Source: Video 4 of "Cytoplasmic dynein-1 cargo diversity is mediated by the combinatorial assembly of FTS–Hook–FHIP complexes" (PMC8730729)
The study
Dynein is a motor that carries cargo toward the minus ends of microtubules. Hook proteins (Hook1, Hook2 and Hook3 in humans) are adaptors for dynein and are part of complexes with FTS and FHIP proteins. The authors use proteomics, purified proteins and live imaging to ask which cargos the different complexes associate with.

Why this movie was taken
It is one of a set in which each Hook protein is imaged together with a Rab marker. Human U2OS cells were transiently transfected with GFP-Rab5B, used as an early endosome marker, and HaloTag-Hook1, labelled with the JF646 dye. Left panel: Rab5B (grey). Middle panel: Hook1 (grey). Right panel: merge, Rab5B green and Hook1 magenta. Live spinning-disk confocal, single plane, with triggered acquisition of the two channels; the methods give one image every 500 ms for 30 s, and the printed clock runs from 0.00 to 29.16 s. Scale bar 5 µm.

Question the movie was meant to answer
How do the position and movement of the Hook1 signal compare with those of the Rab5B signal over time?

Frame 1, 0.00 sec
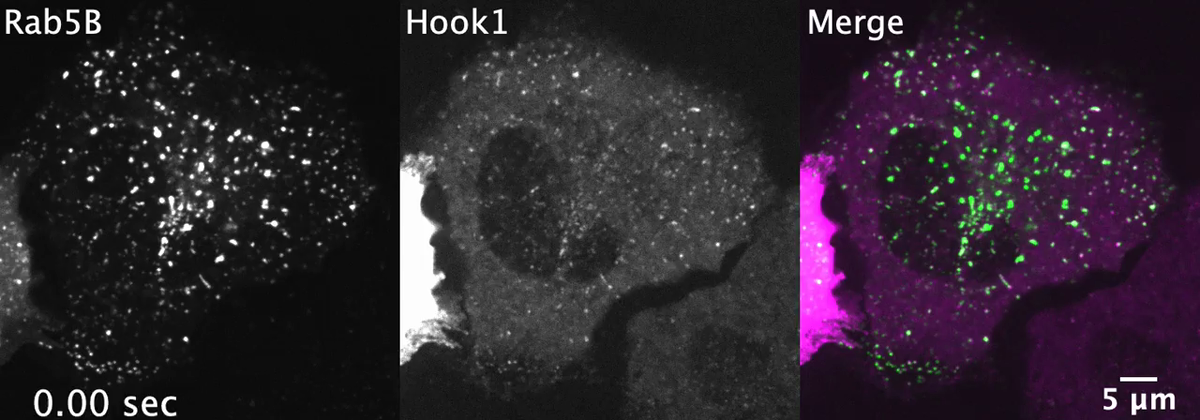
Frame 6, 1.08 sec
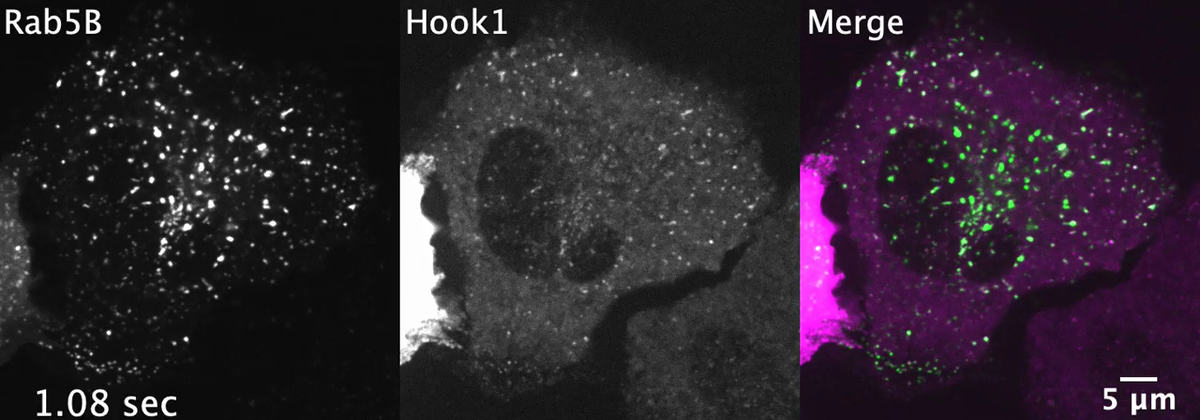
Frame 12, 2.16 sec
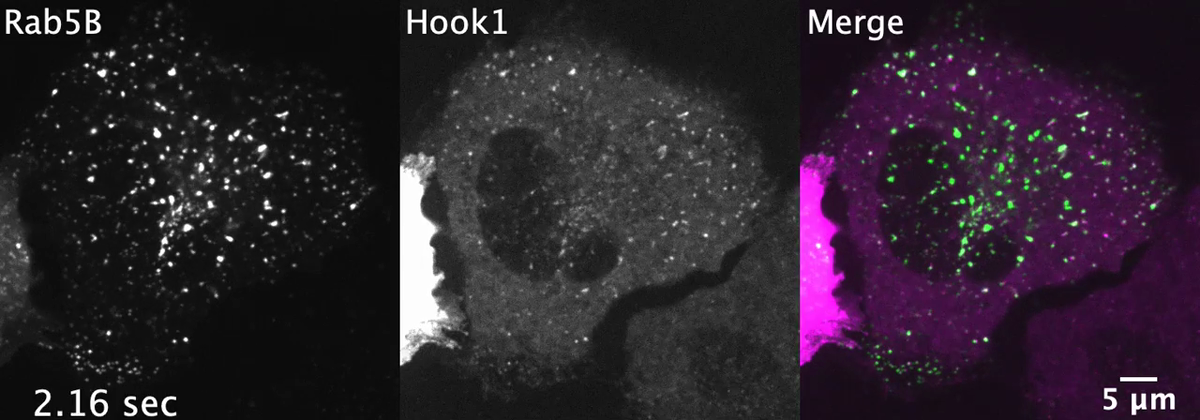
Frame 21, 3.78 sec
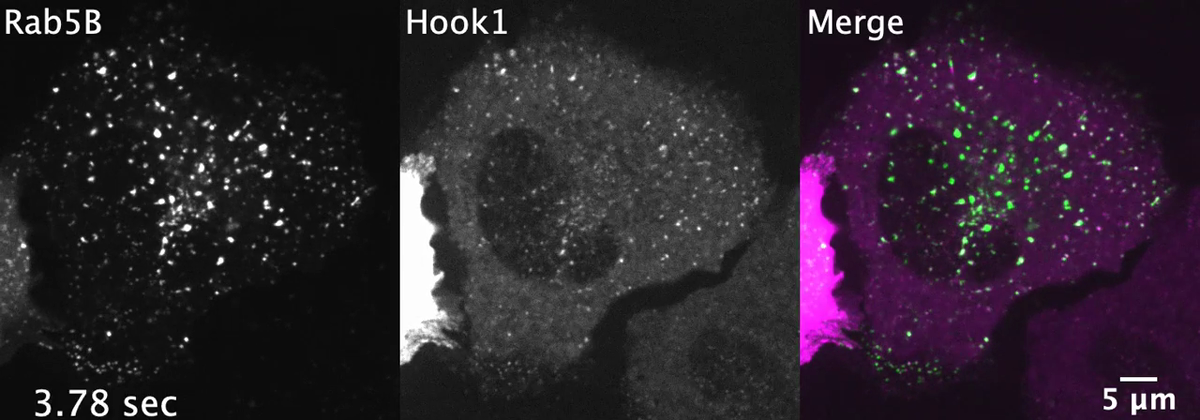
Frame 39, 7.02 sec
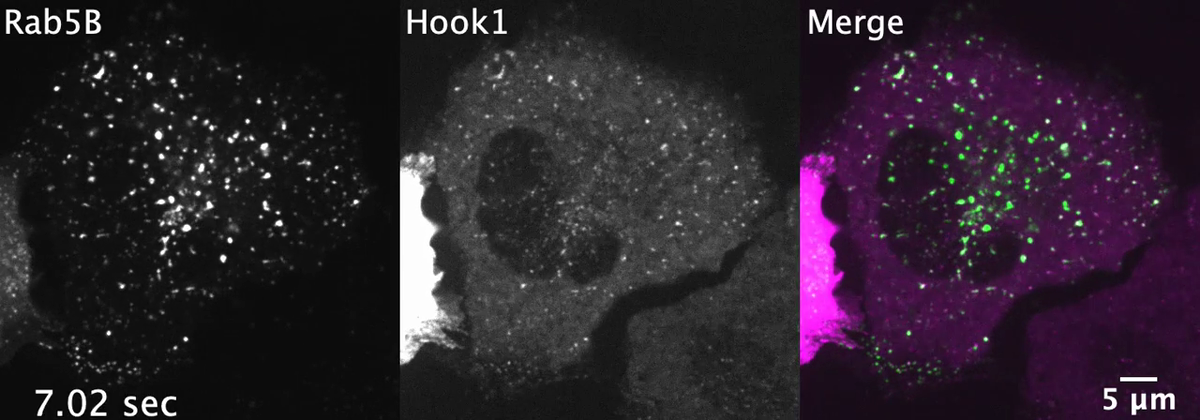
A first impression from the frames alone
A neighbour with diffuse Hook1 signal but no visible GFP-Rab5B shows no obvious bright Hook1 puncta. Seen: this cell has a moderate, grainy Hook1-channel haze and a darker nucleus. Its Rab5B panel is essentially black, and no clear Hook1 puncta stand out in the sampled frames. The adjacent Rab5B-expressing cell has many. The notes never use this accidental comparison. Inference: the bright Hook1 puncta may depend partly on overexpressed Rab5B, which could draw Hook1-FTS-FHIP onto early endosomes. That would mean the high overlap partly reflects the co-transfection. Rival explanations are lower Hook1 expression with puncta below detection, a different focal height, or haze that is only dye background.

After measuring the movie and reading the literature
Neighbour cell has fewer, dimmer Hook1 spots
One neighbouring cell with almost no green Rab5B does contain Hook1 spots, only fewer and fainter ones, and two other cells given no extra Rab5B also show Hook1 spots, so this chance comparison of two cells does not show that added Rab5B creates them.

Hook1 is a dynein adaptor that the source paper places on Rab5 early endosomes through FHIP1B. The first reader saw a neighbour with Hook1 haze, a black Rab5B panel and no bright Hook1 puncta, and asked whether overexpressed Rab5B draws Hook1 onto endosomes. This is one cell compared with one cell, and no available movie or figure matches Hook1 level, dye background and focus, so cause is untested.

What is seen: the neighbour's haze is 62% of the central cell's. It does contain Hook1 puncta, about 12 per frame in the cytoplasm and 11 over the nucleus, against 1 and 0 in an inverted-image control. They are sparser and dimmer than next door. Green is not wholly absent either: faint spots appear with gain, half of them with Hook1 signal versus 5% at random positions, yet most Hook1 puncta there have no visible green. Autofluorescence is possible, as most green spots are static.

Hook1 puncta do not require co-expressed Rab5B in 2 of 2 cells lacking it: Video 8, with Rab1A, has 5.7 puncta per 100 square micrometres versus 7.0 in the central cell here, and the paper's control panel shows puncta and tracks with cytosolic GFP alone. Strict dependence is therefore contradicted.

Several measurements leave a graded effect open. After matching for haze the neighbour still has about fourfold fewer puncta, and none of 63 windows in the central cell is as sparse. The central cell's excess puncta lie almost entirely on Rab5B spots, and Hook1 and Rab5B intensities rise together (rho 0.63). But a marker that labels most endosomes, with size and focus varying, would give the same. Against the idea, equally faint green spots carry at least as much Hook1 in the neighbour. Across movies Hook1 contrast is higher with Rab1A and Hook3 contrast higher with Rab5B: one cell each, unequal noise and display, no consistent direction.

I favour, at about 60%, uneven transfection: less HaloTag-Hook1, perhaps some unbound JF646 after one rinse, and a single focal plane. That is inference, and haze level alone does not account for the whole difference.

The paper shows the neighbour in Figure 5E, without comment in the passages read, and supplies the main control in Figure 5 supplement 1B. What remains is an uncontrolled two-cell difference. Hook1 against endogenous endosome markers, at matched Hook1 level, would decide it. I rate the finding low.

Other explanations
1. GFP-Rab5B boosts Hook1 recruitment (first reader), as a partial effect. Untested as a cause. FOR: per-spot Hook1 rises with Rab5B in the one central cell (Spearman 0.63) and only 5% of its Hook1 puncta >18 lack Rab5B (<5); the excess over the neighbour lies on Rab5B spots; residual 4-fold gap; FHIP1B binds Rab5B-GTP (Figure 5F,G); Hook3 contrast is 1.53 with Rab5B and 0.72 with Rab1A. AGAINST: the correlation is also expected from spot size and focus; equally dim green spots carry as much or more Hook1 in the neighbour (median 7.9-10.5) as in the central cell (5.6-6.8); 62-73% of neighbour Hook1 puncta have no visible green; for Hook1 the movie contrast goes the other way (2.29 with Rab1A, 0.82 with Rab5B). The movie comparison is one cell per condition with different noise and display, and Video 8's higher noise threshold selects strong peaks, so it settles nothing. Likelihood about 15% that it contributes.
2. Haze is mainly unbound or nonspecific JF646 in an untransfected cell. FOR: 25 nM dye for 15 min, one rinse; almost no GFP in a co-transfection (inference). AGAINST: discrete puncta; in Video 6 a GFP-Rab5B neighbour has almost no Hook haze, exposure and display unknown. No untransfected stained cell is shown. Likelihood about 30%, overlapping the best explanation.
3. Focus: puncta are denser over the nucleus in the neighbour. May contribute; single plane, not separable.
4. Strict dependence (no GFP-Rab5B, no puncta): contradicted in 2 of 2 cells lacking it and by puncta in the neighbour. About 2%.
5. GFP bleed-through making the bright spots: not directly measured; unlikely, since equally bright Rab5B spots near the centre carry about half the Hook1 of peripheral ones (25.0 versus 64.4), and in Video 5 Rab5B and Hook2 structures look separate by eye.

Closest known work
PMC8730729 (source, opened) is nearest: Hook1 puncta with Rab5B, and without it (cytosolic GFP, Rab1A), plus FHIP1B binding to GTP-Rab5B. What is left over is only an uncontrolled two-cell difference in puncta number and brightness; I found no comparison of Hook1 recruitment across Rab5B levels there.
PMC11996680 (KIF1C/FHF, opened in passages): FHF predicted to bind Rab5 through FHIP1B. Same link, structural; no Rab5 dose test in the passages read.
PMC7450086 (fly Hook, opened, one passage): Hook as an adaptor in early endosome transport; no such test in that passage.
PMC5018783 (Guo 2016, not opened, seen as a citation): Rab5 and its effector FHF in neurons; a lead only.

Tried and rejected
One absolute brightness threshold exaggerates the gap (0.06 versus 1.98 per 1000 px), so I scaled for haze; this leaves similar noise (4.45 x 0.615 = 2.7 versus 2.6) but assumes puncta scale linearly with haze. A 0.35 x haze threshold was rejected for the nuclear zones because inverted-image peaks were nearly as common. Co-movement in the neighbour was inconclusive and did not help: one Rab5 track moved >=8 px (overlap 0.62), while nine moving Hook1 tracks overlapped only 0.10, chance linking likely. Amplitude/haze across movies is indicative only. Searches found no closer paper. The call allowance is used up, so nothing was added on the final check.

